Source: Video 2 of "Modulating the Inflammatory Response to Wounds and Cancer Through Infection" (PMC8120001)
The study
The authors film neutrophils and macrophages in living, anaesthetised zebrafish larvae, track them with automated software, and ask how bacterial infection bears on their behaviour around skin wounds and pre-neoplastic cells.

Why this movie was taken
It compares needle-stick flank wounds (LW, local wound) in 3 dpf Tg(lyz:DsRed;mpeg1:nls-Clover) larvae injected locally, into a somite, with control medium (left) or non-pathogenic E. coli (right). Top row: confocal fluorescence over a grey transmitted-light view; neutrophils (cytoplasmic DsRed) are magenta, macrophage nuclei (Clover) green. Middle row: software outlines and tracks of neutrophils. Bottom row: the same for macrophage nuclei. White lines are wound margins, outlined by hand; the meaning of the individual track colours is not stated. Bacteria are not assigned a colour in this movie. The printed clock runs 0 to 120 min, covering 0.5 to 2.5 h post-wounding (hpw), with a stated interval of 2 min per frame. No scale bar is visible.

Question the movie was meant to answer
How do neutrophils and macrophages behave around a flank wound with and without E. coli, and do the two conditions differ?

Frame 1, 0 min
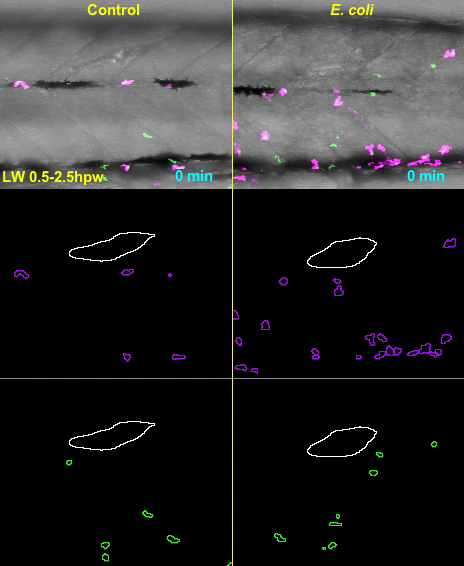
A 3 dpf zebrafish larva already has working innate immunity, and here it faces a needle wound in the flank muscle, just dorsal to the pigmented horizontal midline. Damaged cells release signals such as hydrogen peroxide and ATP, known from other wounds to draw in neutrophils, which crawl quickly, and macrophages, which are usually slower. Bacteria add microbial products that leukocytes sense through pattern-recognition receptors, and the responding tissue makes further chemoattractants. The experiment asks whether E. coli changes how many cells come, how directly they travel and how long they stay. DsRed fills the neutrophils, so their shape is visible, whereas Clover marks only macrophage nuclei, leaving their protrusions unseen.

At 0.5 hpw neither wound outline contains a tracked leukocyte. The control flank has about five outlined neutrophils, along the midline and ventral margin. The E. coli flank has roughly twenty, many crowded along the ventral margin, probably close to vessels or blood-forming tissue, with a few just ventral to the wound. Macrophage nuclei are sparse in both. The infected larva may already be mobilising neutrophils, but half an hour has passed unseen, and differences between individuals or in the region imaged could also explain the gap. Directed migration can be judged only once the cells move.

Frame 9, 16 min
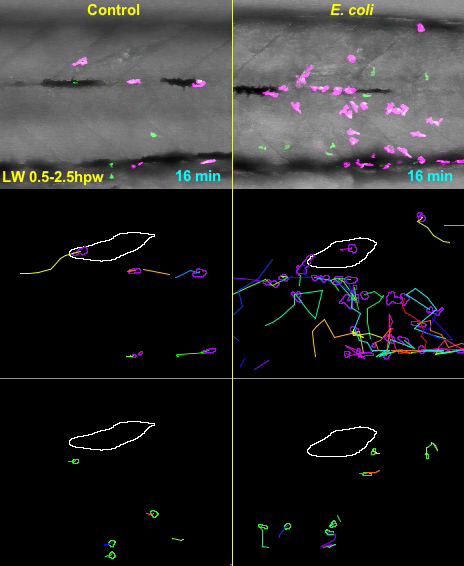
The infected larva is now sending neutrophils out of the ventral margin and across the ventral somites, strengthening the earlier suspicion of mobilisation. More than 25 cells are visible, and many form a band from the ventral margin to the midline, where they collect just below the wound. One neutrophil appears inside the wound by 10 min with no track leading in, perhaps from another depth; another reaches its margin by 16 min. Bacterial products plus damage signals probably drive this. LTB4 relayed between neutrophils could add to it, although at zebrafish tail wounds early recruitment did not need LTB4, only a later wave did (PMC8298094). The paths zigzag, so guidance looks imperfect, although in this crowd some sharp turns could be linking errors.

In the control, one neutrophil follows the midline, then turns dorsally into the wound's edge, while two others move along the midline or ventral margin without approaching. Control macrophages merely shift with the drifting tissue. E. coli-side macrophages make short moves, and none has entered the wound, so neutrophils lead the early response.

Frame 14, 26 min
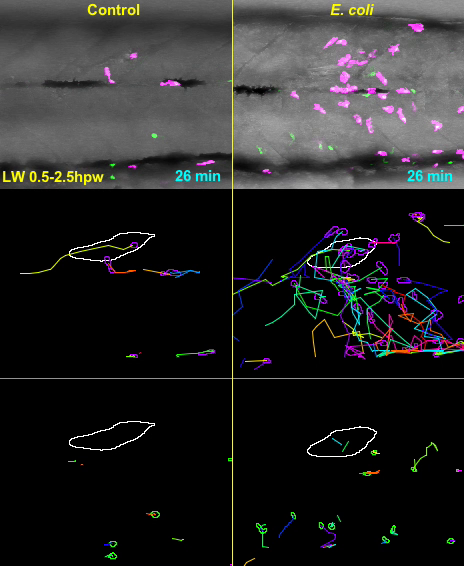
The infected larva's neutrophils have moved from gathering at the midline to occupying the wound. Between 18 and 22 min several push in across its ventral edge and cluster inside, so that neutrophils cover about a quarter of the wound instead of less than a tenth; by 26 min they are more spread out, some already beyond the dorsal margin. Others still crowd the midline below, while the ventral margin thins, so recruitment is drawing down that local pool. The burst of entry fits neutrophil-to-neutrophil relay, but a shared bacterial cue could synchronise arrivals equally well. Overshooting suggests the attractant, perhaps including E. coli themselves, extends past the drawn outline.

The control neutrophil crosses its wound, dims at 24 min and is detected again at 26, probably after changing depth. A second leaves the midline and turns dorsally to the ventral wound edge, so sterile damage alone can attract cells, only far fewer here.

Macrophages still stay out of both wounds: the detections inside the infected one at 20 to 22 min have no nuclear signal beneath them and are probably neutrophil bleed-through. More infected-side nuclei do appear, about 14 against 8 at the start, mainly along the ventral margin. In the control a macrophage enters the field along the midline at 26 min.

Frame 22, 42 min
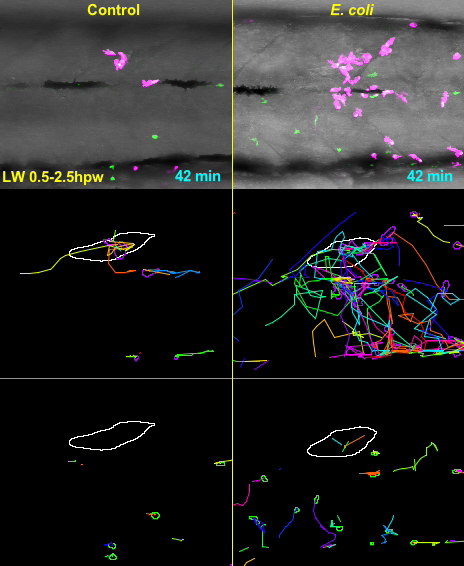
The infected larva's neutrophils are now switching from travelling to gathering. Between 34 and 42 min they pack into touching clusters in and around the wound and at the midline just below, and neutrophils now cover about a third of the wound. This resembles the swarming known from other wounds, though retention by bacteria being engulfed is an alternative: after E. coli injection into zebrafish muscle, many neutrophils held full phagosomes by 2 h (PMC4073276). Neither relay signals nor phagocytosis is visible here. Supply continues: neutrophils bunch at the ventral margin around 32 to 36 min and some then move dorsally, so the local pool is being refilled rather than simply drained, as I suggested earlier. Another neutrophil takes a fairly direct route to the dorsal wound edge, whereas one that had overshot fades near the dorsal margin.

In the control, the first neutrophil turns back towards the second, and both loop within the wound, so sterile damage can also retain cells. A third nears along the midline.

Two infected-side macrophages move dorsally towards the midline. The detection inside the wound shows no nuclear signal of its own. In the control, the macrophage that came in along the midline advances towards the wound until about 34 min, then drifts back a little and pauses; the other nuclei stay put.

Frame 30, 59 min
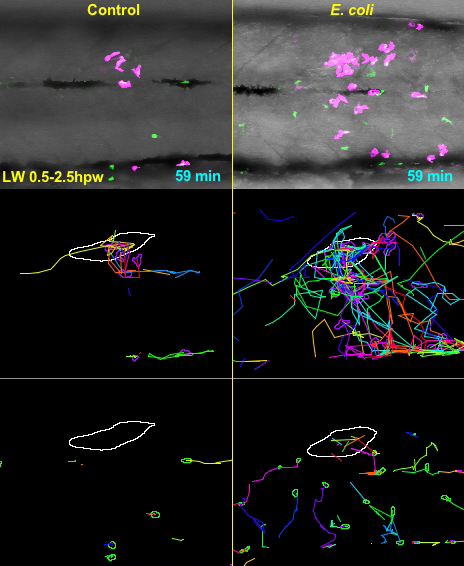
The infected larva's neutrophils are consolidating on the wound while the crowd below it breaks up. By 59 min a dense cluster covers almost half of the wound, through its centre and dorsal half, leaving the wound corner filled with streaky damaged-looking muscle almost free of cells. The touching group at the midline has separated into elongated and then scattered cells, so some probably joined the wound cluster, although individual paths cannot be resolved there. Whatever holds the cells, swarm signals or bacteria, seems focused on part of the damage. Recruitment continues, with one neutrophil leaving the ventral margin after about 53 min and crossing the somite. Another runs dorsally away from the midline around 51 to 53 min, so attraction is not universal.

In the control, a neutrophil appears below the midline at about 46 min and reaches it by 55, making four cells in or near the wound.

Macrophages are now converging slowly. One infected-side nucleus climbs to the midline, and the control nucleus that paused on the midline moves steadily along it towards the wound. The brief multiple detections inside the infected wound at 48 min probably come from neutrophil signal.

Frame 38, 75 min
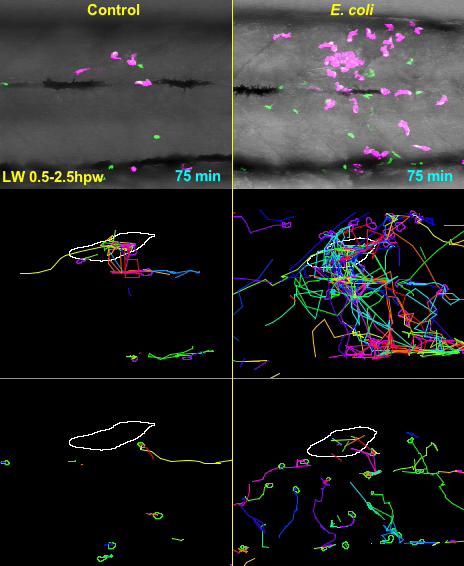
The infected larva's neutrophil response is becoming dynamic rather than simply consolidating. The dense cluster persists but loosens, covering about a third of the wound at 65 min against almost half at 59, then recovers by 75, so probably it turns over while something, swarm signals or bacteria, keeps holding cells. Meanwhile a group at its dorsal edge streams toward the dorsal margin from 61 to 65 min, and the neutrophil signal dorsal to the wound rises about fourfold by 75. This could be early dispersal or a wider search for bacteria; some may be newcomers, since one neutrophil enters along the dorsal flank at about 63 to 65 min and approaches the wound. Supply from the ventral margin also continues, with cells crossing the somite by 73 to 75 min.

In the control, one neutrophil reaches the wound's ventral edge, away from its companions, while another shuttles along the midline, suggesting that the attraction is loose.

The control macrophage speeds up more than twofold along the midline, turns dorsally by 65 min and stops just outside the wound by about 67, as if a guidance cue had sharpened. An infected-side nucleus climbs dorsally, and another stays at the wound edge, where it has been since the start and so may be a resident cell; clear entry is still unseen.

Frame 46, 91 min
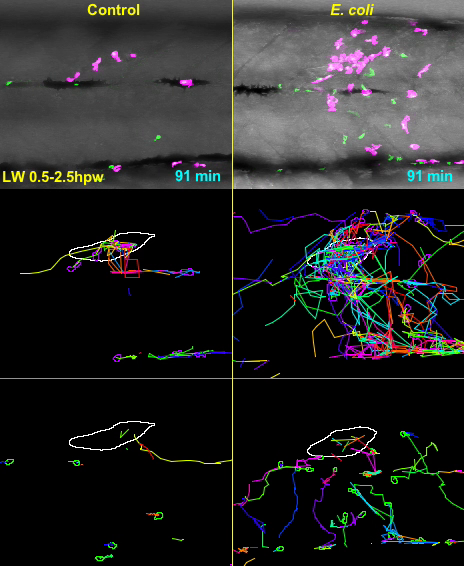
The control larva's macrophage now completes its approach. Between 77 and 83 min its nucleus crosses the wound edge and lies against neutrophils inside, near bright refractile material that is probably damaged tissue; the signal then fades and is lost by about 89 min, probably through a change of depth. It carries its own nuclear signal all the way in, so this is not neutrophil bleed-through. It may be inspecting the cells or debris, but contact alone does not show engulfment. Control neutrophils meanwhile spread out: one slips ventrally from the wound's edge towards the midline and another travels away along it, possibly early dispersal.

The infected larva's neutrophil cluster expands. From 77 to 83 min cells fill the ventral corner of the wound that had stayed sparse, bringing coverage to just over half, so retention persists while individual cells rearrange. The neutrophil running in along the dorsal flank reaches the area dorsal to the wound by about 83 min, so recruits are not solely ventral. Others linger below the midline.

Infected-side macrophages are accumulating at last: several line up along the midline, and six or seven nuclei now lie beside the wound against three at 73 min. One reaches its ventral edge by 85 to 91 min.

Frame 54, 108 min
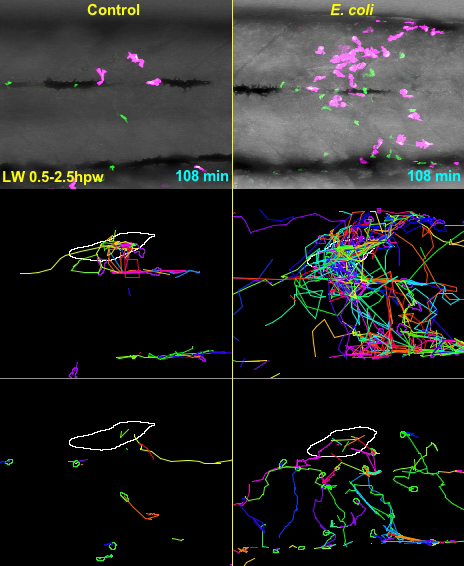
A macrophage has now entered the infected wound. Its nucleus, which had come from the midline, crosses the ventral edge between 91 and 93 min and moves to the border of the neutrophil cluster by 102 to 104, where it is lost by 106, probably beneath the neutrophils. It lies clear of neutrophil signal for most of this path, so the entry is real, though engulfment cannot be seen. The wound cluster persists and recruitment continues: a new neutrophil enters the field along the midline at 102 min and reaches the ventral side of the wound by 108, a fast, direct run. Others lift off the ventral margin, while a string forms along the dorsal margin, either dispersing or searching. Macrophages climb from the ventral somite towards neutrophils below the midline; continuing bacterial or neutrophil-derived cues could explain this.

The control wound exchanges neutrophils with the midline rather than emptying. The cell that had moved out along the midline returned by 97 min, one climbs into the wound at 99, another moves outward again, and at 108 two sit at the ventral edge while a third climbs back from the midline. A second control macrophage begins to stretch and shift in the ventral somite at about 93 min and heads dorsally from 99. The earlier one has not been redetected.

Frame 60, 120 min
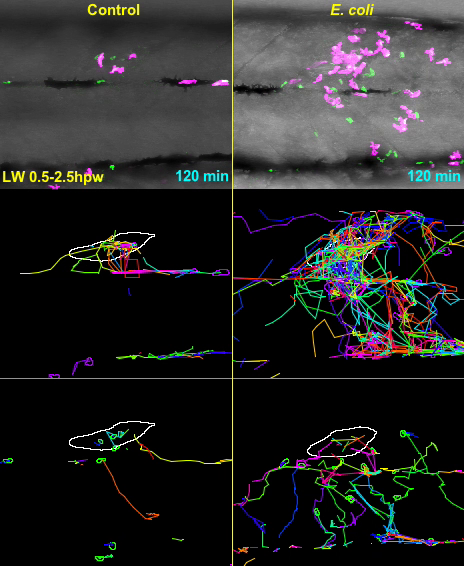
At 2.5 hpw, the control wound still exchanges neutrophils rather than losing them for good. One neutrophil streams ventrally out of the wound, reaches the midline by about 114 min and follows an earlier leaver rapidly outward. The wound is emptiest at 112 to 114 min; then a cell that had dropped to the midline turns back and another returns, leaving three in or near the wound. Small nuclear macrophage signals, free of neutrophil signal, reappear from 110 min where the earlier macrophage was lost, so it had probably stayed at another depth. The ventral macrophage reaches the midline by about 116 min. Another macrophage meets the outgoing neutrophils on the midline; the overlap shows no engulfment.

The infected larva still holds its dense cluster over about half of the wound, and neutrophils from the ventral margin gather partway up the somite. The dorsal string breaks up as cells spread into the flank, favouring searching over departure. Macrophages lie mostly along the midline and ventral margin, with faint nuclear signals again in the wound at 116 to 120 min. In this pair, E. coli goes with many more neutrophils at the wound and nearly three times the starting number of macrophage nuclei, yet about a third of the visible neutrophil signal is in the wound in both larvae. Two larvae cannot establish cause.

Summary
A flank wound recruits two kinds of phagocyte: fast neutrophils and, usually later, macrophages. Damage signals, joined by microbial products when E. coli is present, probably guide both. At 0 min (0.5 hpw) neither wound holds a tracked leukocyte, but the infected flank already has about twenty neutrophils, against five in the control. Infected-side neutrophils leave the ventral margin, cross the somites and gather below the wound by 16 min. They enter mainly at 18 to 22 min and form a dense cluster by 42 to 59 min. This loosens around 65 min, spreads to cover about half of the wound by 79 to 83, and persists to 120 min while recruits keep arriving and other cells scatter dorsally. In the control, the first neutrophil enters by 14 to 16 min and about four cells are in or near the wound by 59. They then come and go by way of the midline, with three in or near the wound at the end. Infected-side macrophage nuclei rise from about 8 to more than 20 and collect along the midline; one enters the wound at 91 to 93 min and reaches the cluster by 102 to 104. In the control, where numbers hardly change, one macrophage enters at 77 to 83 min, and another, long stationary, starts to move at about 93.

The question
The movie answers partly. Many more neutrophils reach the infected wound and form a lasting cluster, whereas the control wound holds only a few that exchange with the midline (26, 59, 91 and 120 min). First entry is not clearly earlier with E. coli, and at the end about a third of the visible neutrophil signal lies in the wound in both larvae. So the difference here is mainly how many cells are available and keep arriving, not the share that ends up in the wound, although overlap hides cells in the cluster. Macrophages behave differently too: on the infected side they accumulate in the field and around the wound (from about 75 min), but in both larvae only one or a few enter, after the neutrophils. One larva per condition, unequal starting numbers and crowded tracks prevent attributing the difference to E. coli or comparing speed and directness reliably.

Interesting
1. The infected wound's neutrophil cluster persists while nearby groups dissolve (42 to 120 min). Swarm signalling or bacterial capture could hold it. Half of sterile zebrafish tail wounds in one study formed swarms lasting about two hours (PMC8298094), so bacteria need not be required. Persistence is clear; the cause is not. Image fluorescent E. coli, block LTB4 signalling, and photoconvert clustered cells to measure turnover.

2. Control neutrophils and one macrophage repeatedly travel along the horizontal midline before turning dorsally, and infected-side cells pause there. The myoseptum may offer an easy path or adhesive guidance. I am fairly sure of the pattern, because in an older sterile-wounded larva from the same study a neutrophil also shuttles along the midline and then turns dorsally to the wound. Label matrix, vessels and nerves, then move the wound or disrupt the septum.

3. A control macrophage stays put for about 90 min, then stretches, heads dorsally and reaches the midline by about 116 min. A late cue, perhaps from neutrophils or from the macrophage already in the wound, could have activated it. The delay is clear in this one cell; the trigger is a guess. Track more larvae with and without neutrophils, using a cytoplasmic macrophage reporter to catch earlier protrusions.

